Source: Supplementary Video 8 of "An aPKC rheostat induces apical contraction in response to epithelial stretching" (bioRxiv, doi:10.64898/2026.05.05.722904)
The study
The authors use Drosophila egg chambers, in which an epithelium of follicle cells surrounds the germline cells (nurse cells and oocyte), to study how the apical kinase aPKC and its substrates, including the polarity protein Yurt, relate to epithelial cell shape.

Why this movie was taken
It is one of several films of egg chambers deformed mechanically rather than by normal development. Living egg chambers (stages beyond 9 removed) are cultured ex vivo and pressed gently under a coverslip. Greyscale shows GFP-Yurt, Yurt tagged with GFP at its own gene. There is no drug or mutant clone. The apical side of the follicle cells faces inward, towards the germline. Single panel, one egg chamber, with parts of others at the edges. Stated interval 5 min per frame; no clock is printed, and the moment of compression relative to the first frame is not stated. Scale bar 10 µm. The similar Video 7 shows a different egg chamber; matching this file to Video 8 rests on its file label.

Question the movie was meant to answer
Does the distribution of GFP-Yurt in the follicle cells change while the egg chamber is compressed, and if so, where and when?

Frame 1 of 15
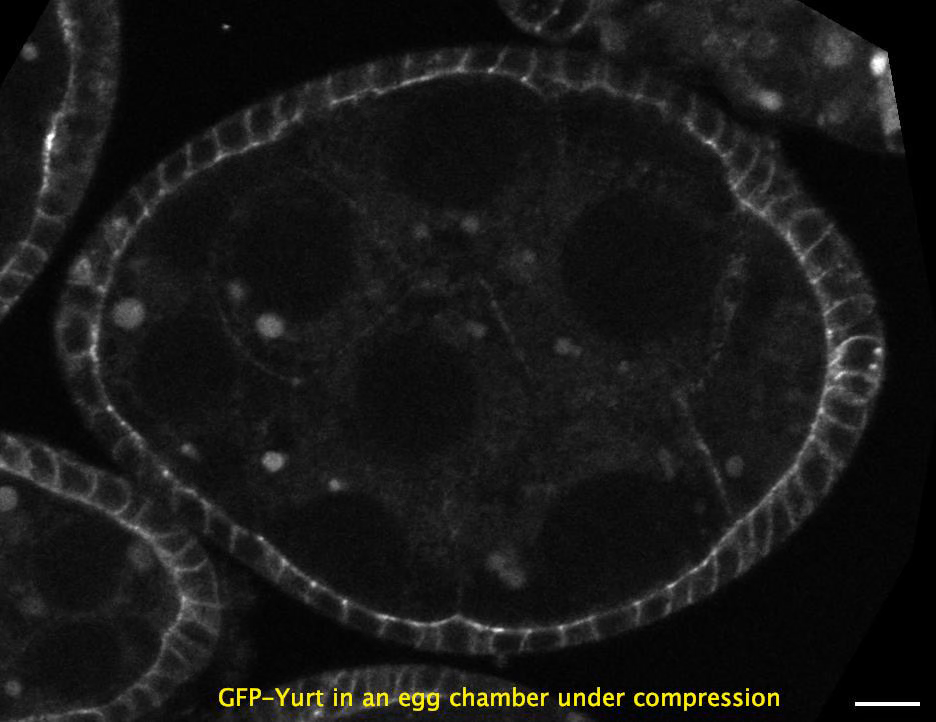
This egg chamber is a germline cyst of nurse cells, with large dark nuclei, and an oocyte, probably the compartment behind the oblique membrane at the end with the taller follicle cells, which would make that end posterior. A one-cell-thick follicular epithelium encloses them, its apical surfaces against the germline and its basal surfaces outward. Yurt is a membrane-associated FERM-domain protein. From other work, aPKC phosphorylates Yurt and keeps it off the apical domain, confining it laterally, while Yurt in turn restrains apical determinants such as Crumbs and aPKC. Apical Yurt can therefore hint at altered aPKC control, but GFP-Yurt reports location, not kinase activity. Pressing the chamber should stretch the epithelium, testing whether deformation alone shifts this balance.

GFP-Yurt already outlines lateral membranes and also lines the apical side, so this is not a purely lateral pattern. The apical line is strong along stretches of the low-cuboidal flank epithelium, whereas lateral outlines are prominent in the taller posterior cells, including a small bright group that may be the polar cells. Germline membranes carry only faint signal, so they probably add little to the apical line. Compression may already have begun, so this is a starting reference rather than an unstressed baseline.

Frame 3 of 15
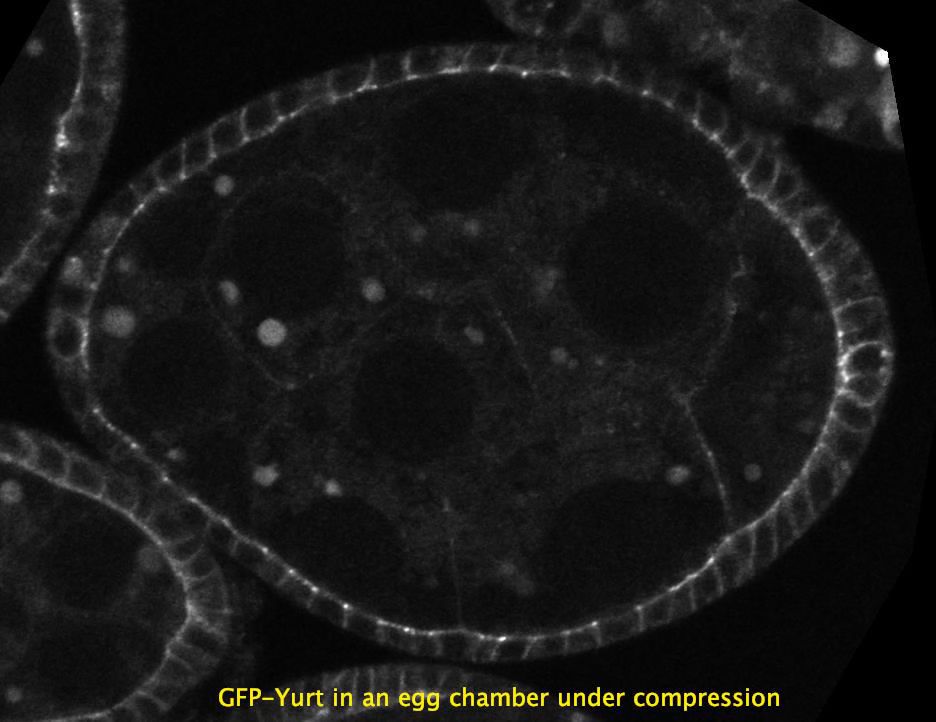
The chamber is being flattened and spreads: over about 10 minutes its cross-section grows by roughly 2% in both length and width, and the follicle epithelium is carried outward around it. The small inward ridges in the apical contour of the two flanks, including one where nurse cells meet, smooth out, probably as pressure from the germline takes up slack. The apical contour, followed along those ridges, also becomes about 2% longer, so the cells are probably already widening at their apices and not only unfolding.

GFP-Yurt has not moved wholesale onto or off the apical side, but it becomes more concentrated in beads at the apical-lateral corners, where the adherens junctions lie. These beads brighten slightly while the lateral outlines dim, a change of roughly 12% in the junctional-to-lateral balance that appears along most of the flanks and posterior. The free apical line between beads does not brighten with them, so both flanks look more beaded. Early recruitment of Yurt to the junctions is a reasonable reading, although straightening of the surface or a small change in optical section could contribute. Posterior cells keep clear apical and lateral signal.

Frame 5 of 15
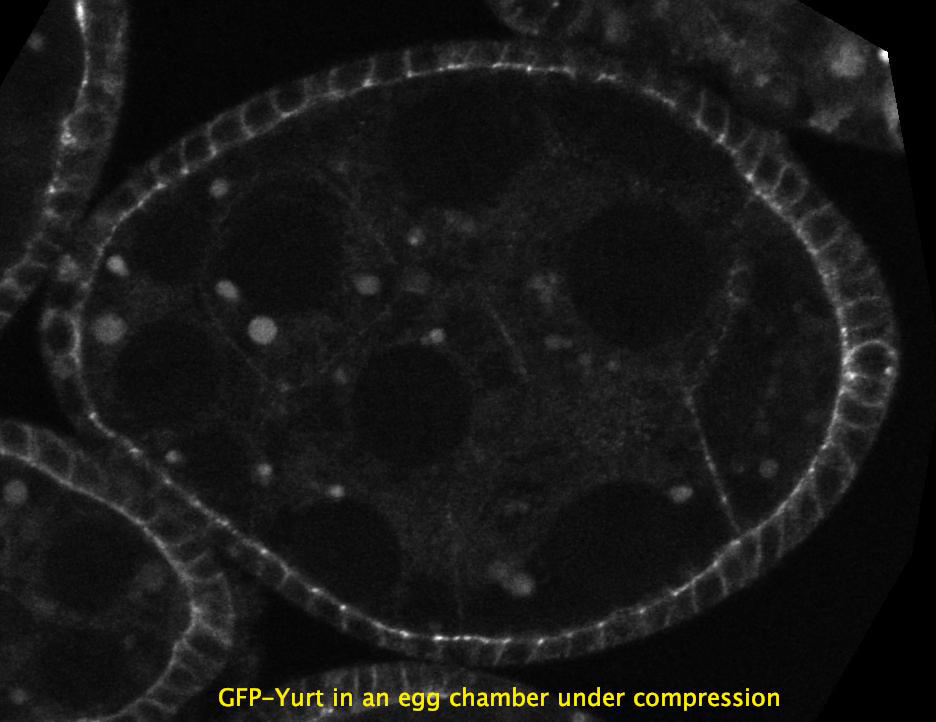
The compressed chamber keeps spreading slowly, lengthening by roughly 1% over 10 minutes, as the germline presses the epithelium outward. The remaining inward ridges flatten, most clearly where the oocyte-nurse cell boundary meets one flank and, more subtly, where a nurse cell boundary meets the other. The follicle cells stay joined in one continuous layer, and the last visible slack is nearly gone, so further spreading must increasingly stretch the cells.

GFP-Yurt stays concentrated in the corner beads without a further net shift between apical and lateral membranes. Both flanks retain an apical line, with short stretches at mid-flank where it runs continuously between the beads, and the anterior cells keep theirs too. Posterior cells still carry both apical and lateral Yurt. So far the change is confined to the junctional corners, and whatever control places Yurt on the free apical surface is not visibly overturned by this modest deformation.

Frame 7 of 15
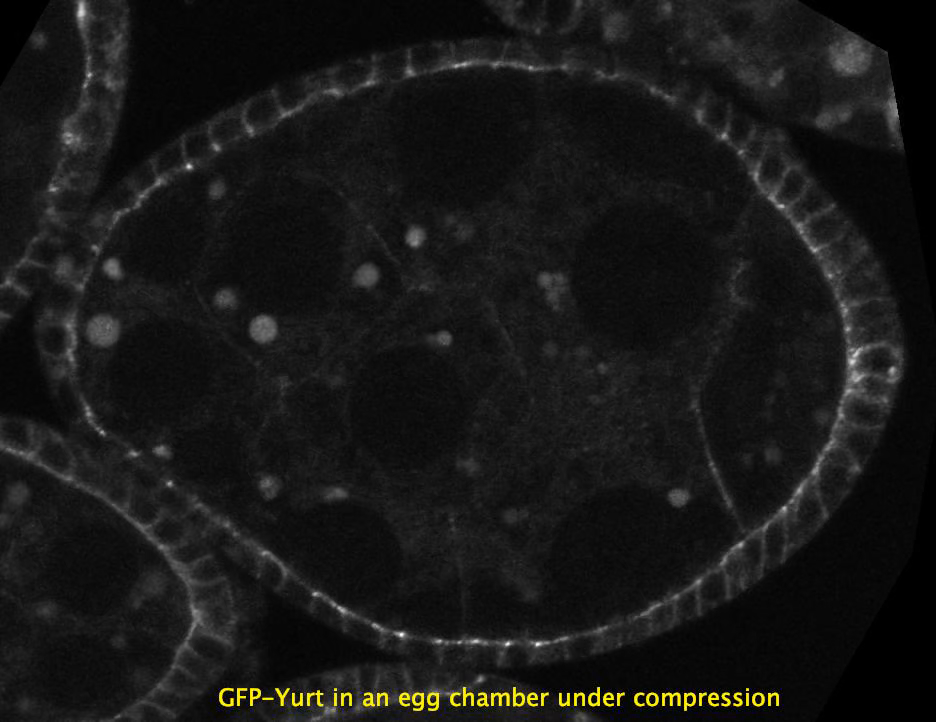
The chamber is still yielding, at about the same pace: it lengthens by a little over 1% over these 10 minutes. The gaps that separated its anterior end from neighbouring chambers have largely closed, so those follicle cells are now squeezed between the germline and their neighbours and look lower than at the start. Inside, the part of the oocyte-nurse cell boundary next to its attached corner changes from nearly straight to gently bowed toward the nurse cells. The compressed germline cells are probably redistributing pressure and shape among themselves, although a slightly different optical section could contribute.

On the flank nearest the oocyte's attached corner, follicle cells now show a longer, more continuous apical line of GFP-Yurt, with signal filling in between the corner beads while lateral outlines are faint. The middle of the opposite flank also fills in between its beads, though the rest of that flank stays uneven. This could be an early apical gain following the junctional one, but it is not tissue-wide: anterior cells look more broken and beaded, and the taller posterior cells retain both apical and lateral Yurt, as does the bright presumed polar-cell group.

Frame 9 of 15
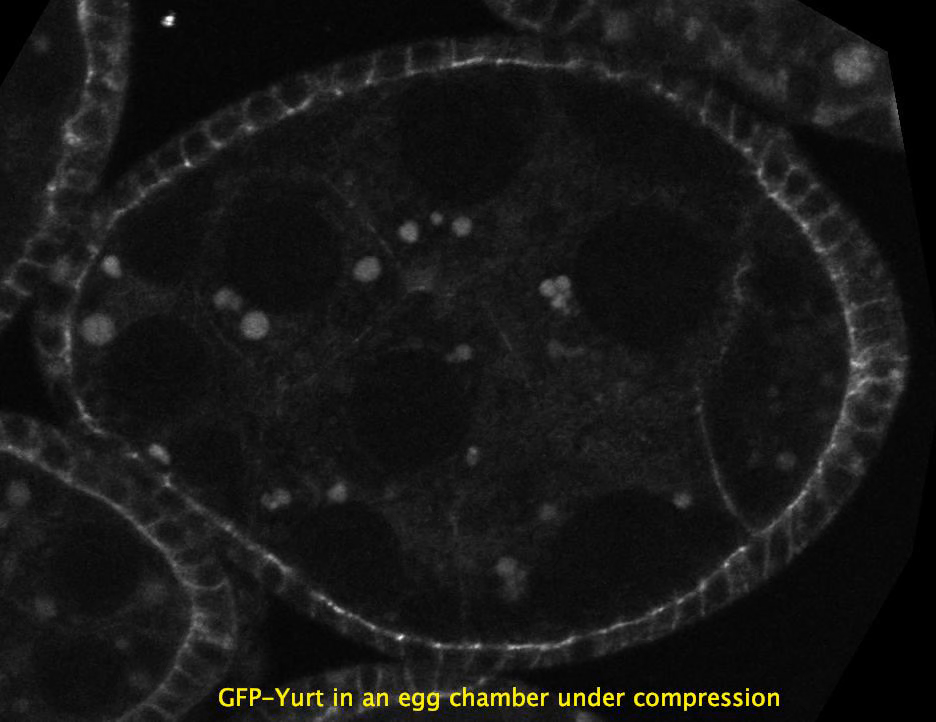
The chamber is giving way more slowly, lengthening and widening by only about half a percent as the germline pushes the epithelium outward. The oocyte-nurse cell boundary bows further near its attached corner, and that corner shifts slightly toward the posterior, so the germline compartments are probably still adjusting to the load.

Follicle cells on the flank nearest that corner keep their long apical line of GFP-Yurt, which now looks more even between the cell corners, with fewer separate beads. Its persistence makes the local apical gain suggested earlier somewhat more credible. The anterior cells also regain a smoother apical line, so their earlier broken look was probably not a lasting loss. The opposite flank remains uneven and the posterior cells keep lateral Yurt, so there is still no tissue-wide switch. The presumed polar-cell group loses its clear ringed outline, but nurse cell outlines change as well, so a shift in optical section is likelier there than Yurt relocalisation.

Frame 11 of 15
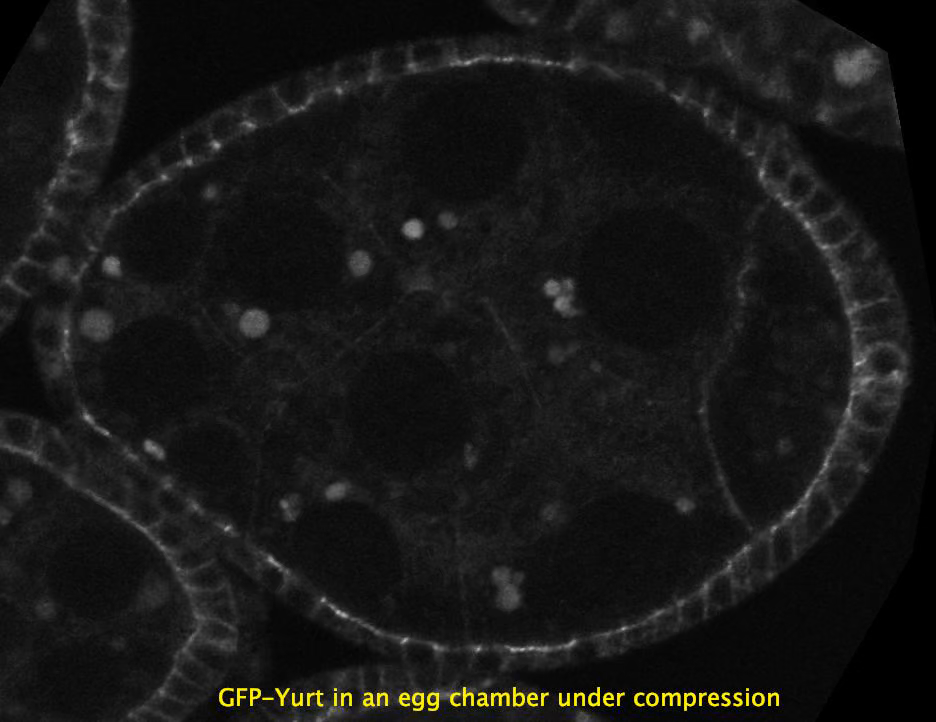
The chamber has almost stopped spreading, with its outline changing by well under 1% over these 10 minutes, so the germline and stretched epithelium are probably close to balancing the load. The oocyte-nurse cell boundary keeps its bow toward the nurse cells, suggesting that the germline compartments have also nearly settled.

Follicle cells show no further build-up of apical GFP-Yurt. The flank nearest the oocyte's attached corner retains its long apical line, although toward that corner it is a little less even and lateral outlines remain visible beside it. The opposite flank keeps a continuous apical stretch at its middle with beads elsewhere, and the anterior line is patchy again. This waxing and waning argues for a maintained, locally variable apical pool rather than a progressive shift.

The presumed polar cells regain a bright ringed outline at the posterior, while several nurse cell membranes sharpen, which supports a change in optical section as the reason the ring was lost earlier.

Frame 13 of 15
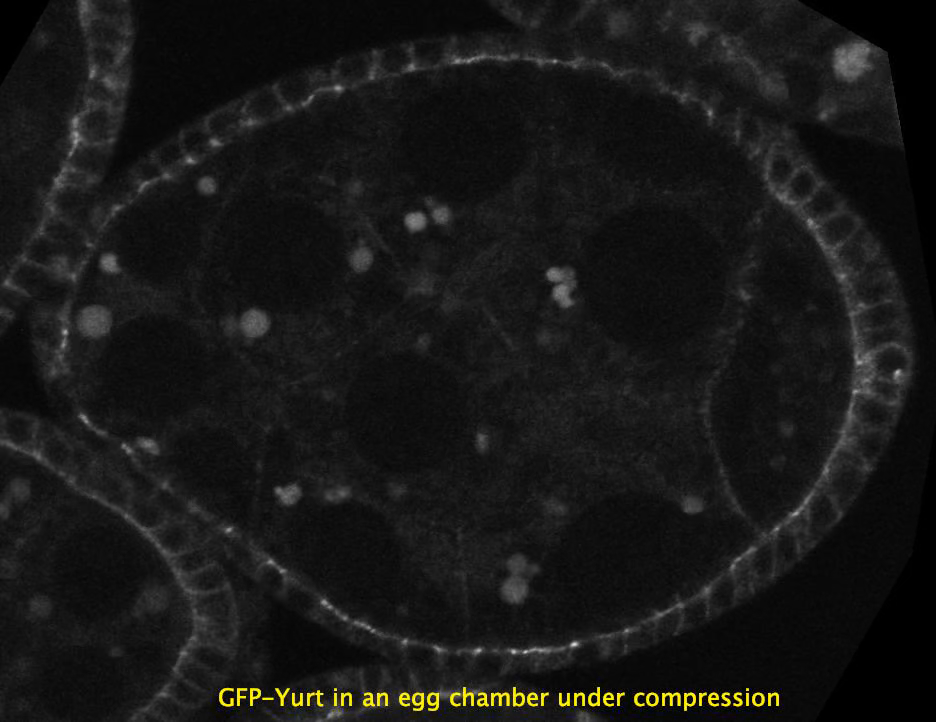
The chamber is near mechanical balance but still creeping: its outline again grows by well under 1%, at about the same slow rate as before, and the oocyte-nurse cell boundary keeps its bow, with its attached corner only slightly closer to the posterior. The epithelium stays unbroken, so the follicle cells carry the load while yielding very slowly.

GFP-Yurt keeps the same mixed distribution. The flank nearest that corner retains its long apical line, and the opposite flank keeps its continuous middle stretch, with a faint but more even line reaching further toward the posterior. Posterior cells still show lateral as well as apical Yurt. If deformation alone were steadily weakening apical exclusion by aPKC, the apical pool should grow relative to the lateral one. Instead, corner beads, free apical line and lateral outlines dim together, keeping their proportions, as expected from bleaching or a gradual loss of focus.

The oocyte boundary and several nurse cell membranes fade together, so a slight change in optical section probably explains much of the local variation.

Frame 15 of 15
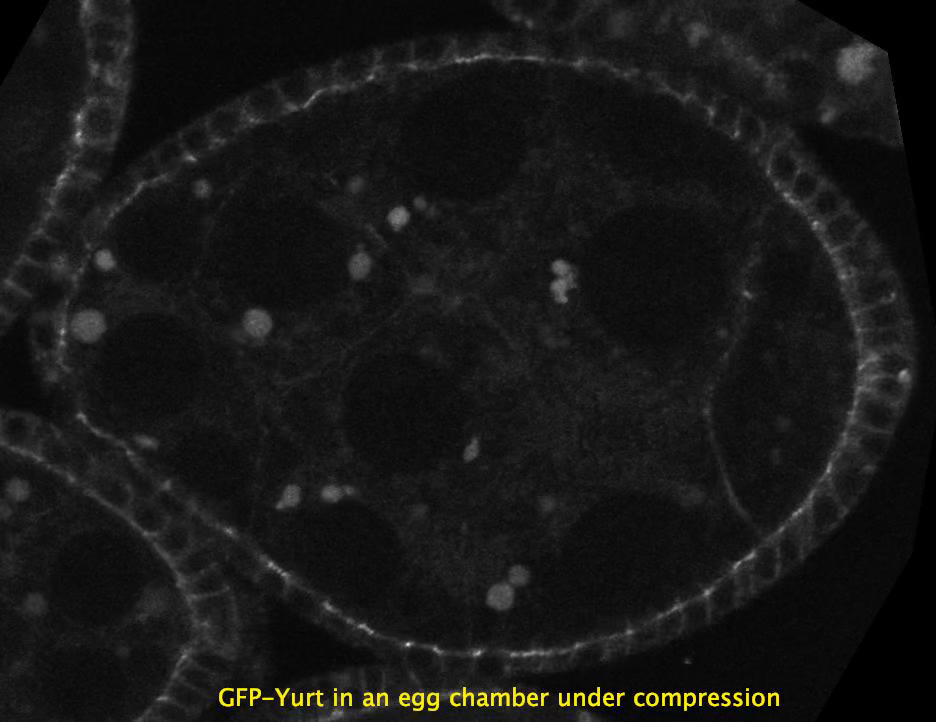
The chamber stays close to mechanical balance in this last interval: its outline again grows by only about half a percent or less, the oocyte-nurse cell boundary keeps its bow, and the follicle cells remain a continuous layer.

GFP-Yurt stays in its mixed pattern. Both flanks keep their apical lines, that nearest the oocyte's attached corner a little more beaded again, and the taller posterior cells retain apical and lateral signal. The presumed polar cells lose their clear ring again while nurse cell membranes change visibility, so a shifting optical section remains the likelier explanation.

Over about 70 minutes, then, two modest responses stand out. In the first 10 minutes Yurt became more concentrated at the apical-lateral corners, and by about 30 minutes flank cells near the oocyte's attached corner had a more continuous apical line, which they largely kept. That order, junctions before free apical surface, would fit a stepwise easing of aPKC-dependent exclusion under stretch, but with apical Yurt present from the start, no uncompressed baseline and a drifting focus, this movie alone cannot establish it. Apical and lateral signals have both fallen by about a third since the start, leaving their overall balance nearly unchanged. There is no tissue-wide move from lateral to apical membranes, and the reporter cannot show aPKC activity itself.

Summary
The follicle cells form a single sheet around the germline, apical side inward. From other work, aPKC phosphorylation keeps Yurt off the apical membrane [PMC8282337]. Here GFP-Yurt lined apical and lateral membranes from the first frame, so the exclusion was already incomplete or compression had already begun. As the chamber was flattened, its section lengthened and widened by about 6% each over 70 minutes. Most of this came in the first 40 minutes; after about 50 only a slow creep remained. The apical contour lengthened by about 7% although its inward ridges flattened by 20 minutes, so the cells probably widened as well as unfolding, without breaking. Anterior cells also became lower as they were squeezed against neighbouring chambers. Yurt first became more concentrated at the apical-lateral corners, within 10 minutes. The flank near the oocyte's attached corner then gained a more continuous apical line by about 30 minutes and largely kept it, a little more beaded at 70. The opposite flank became beaded and later partly continuous again. Posterior cells stayed taller, with both apical and lateral Yurt. Yurt's location does not measure aPKC activity.

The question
Partly. Between frames 1 and 3 the corner beads gain roughly 12% relative to lateral membranes along most of the flanks and posterior. GFP-Yurt then probably spreads between the beads in one region, the flank near the oocyte's attached corner: partly beaded in frames 1 to 5, longer and more even from frame 7 to about 13. Averaged over the flanks and posterior, the later apical gain is not distinguishable from local variation, and by the end beads, free apical line and lateral outlines have all dimmed by about a third, so the apical share has not risen overall. No abrupt tissue-wide relocation is visible. The chamber in Video 7 shows the same order much more strongly: beads first, then a free apical line that rises by about 70% relative to lateral membranes on one flank. This movie is compatible with a weaker version of that response, but apical Yurt is present from the start and there is no uncompressed baseline, so it cannot show that compression caused the apical pool. Apical-to-lateral ratios from before loading onward would.

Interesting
First, the oocyte-nurse cell boundary changes from nearly straight to bowed toward the nurse cells between frames 5 and 9, deepens slightly until about frame 13 and stays bowed. The oocyte may hold slightly higher pressure or the boundary lower tension, or it may simply be cut at another level. I am moderately sure of the shape change and unsure of the cause; volume imaging and laser cuts of the boundary would test it.

Second, flank and posterior cells differ: posterior cells keep most of their height and their lateral Yurt while the low flank cells show mainly apical lines. Starting cell shape or posterior fate may set the sensitivity to stretch. I am fairly sure of the pattern; tracking strain and Yurt in each cell, with posterior fate altered, would separate these.

Third, bright round bodies in the nurse cells change position and some form a lasting cluster by frame 9. They could be autofluorescent lysosomes or other vesicles, carried by cytoplasmic flow, rather than Yurt. Their identity is uncertain; untagged chambers and a lysosomal dye would test it.

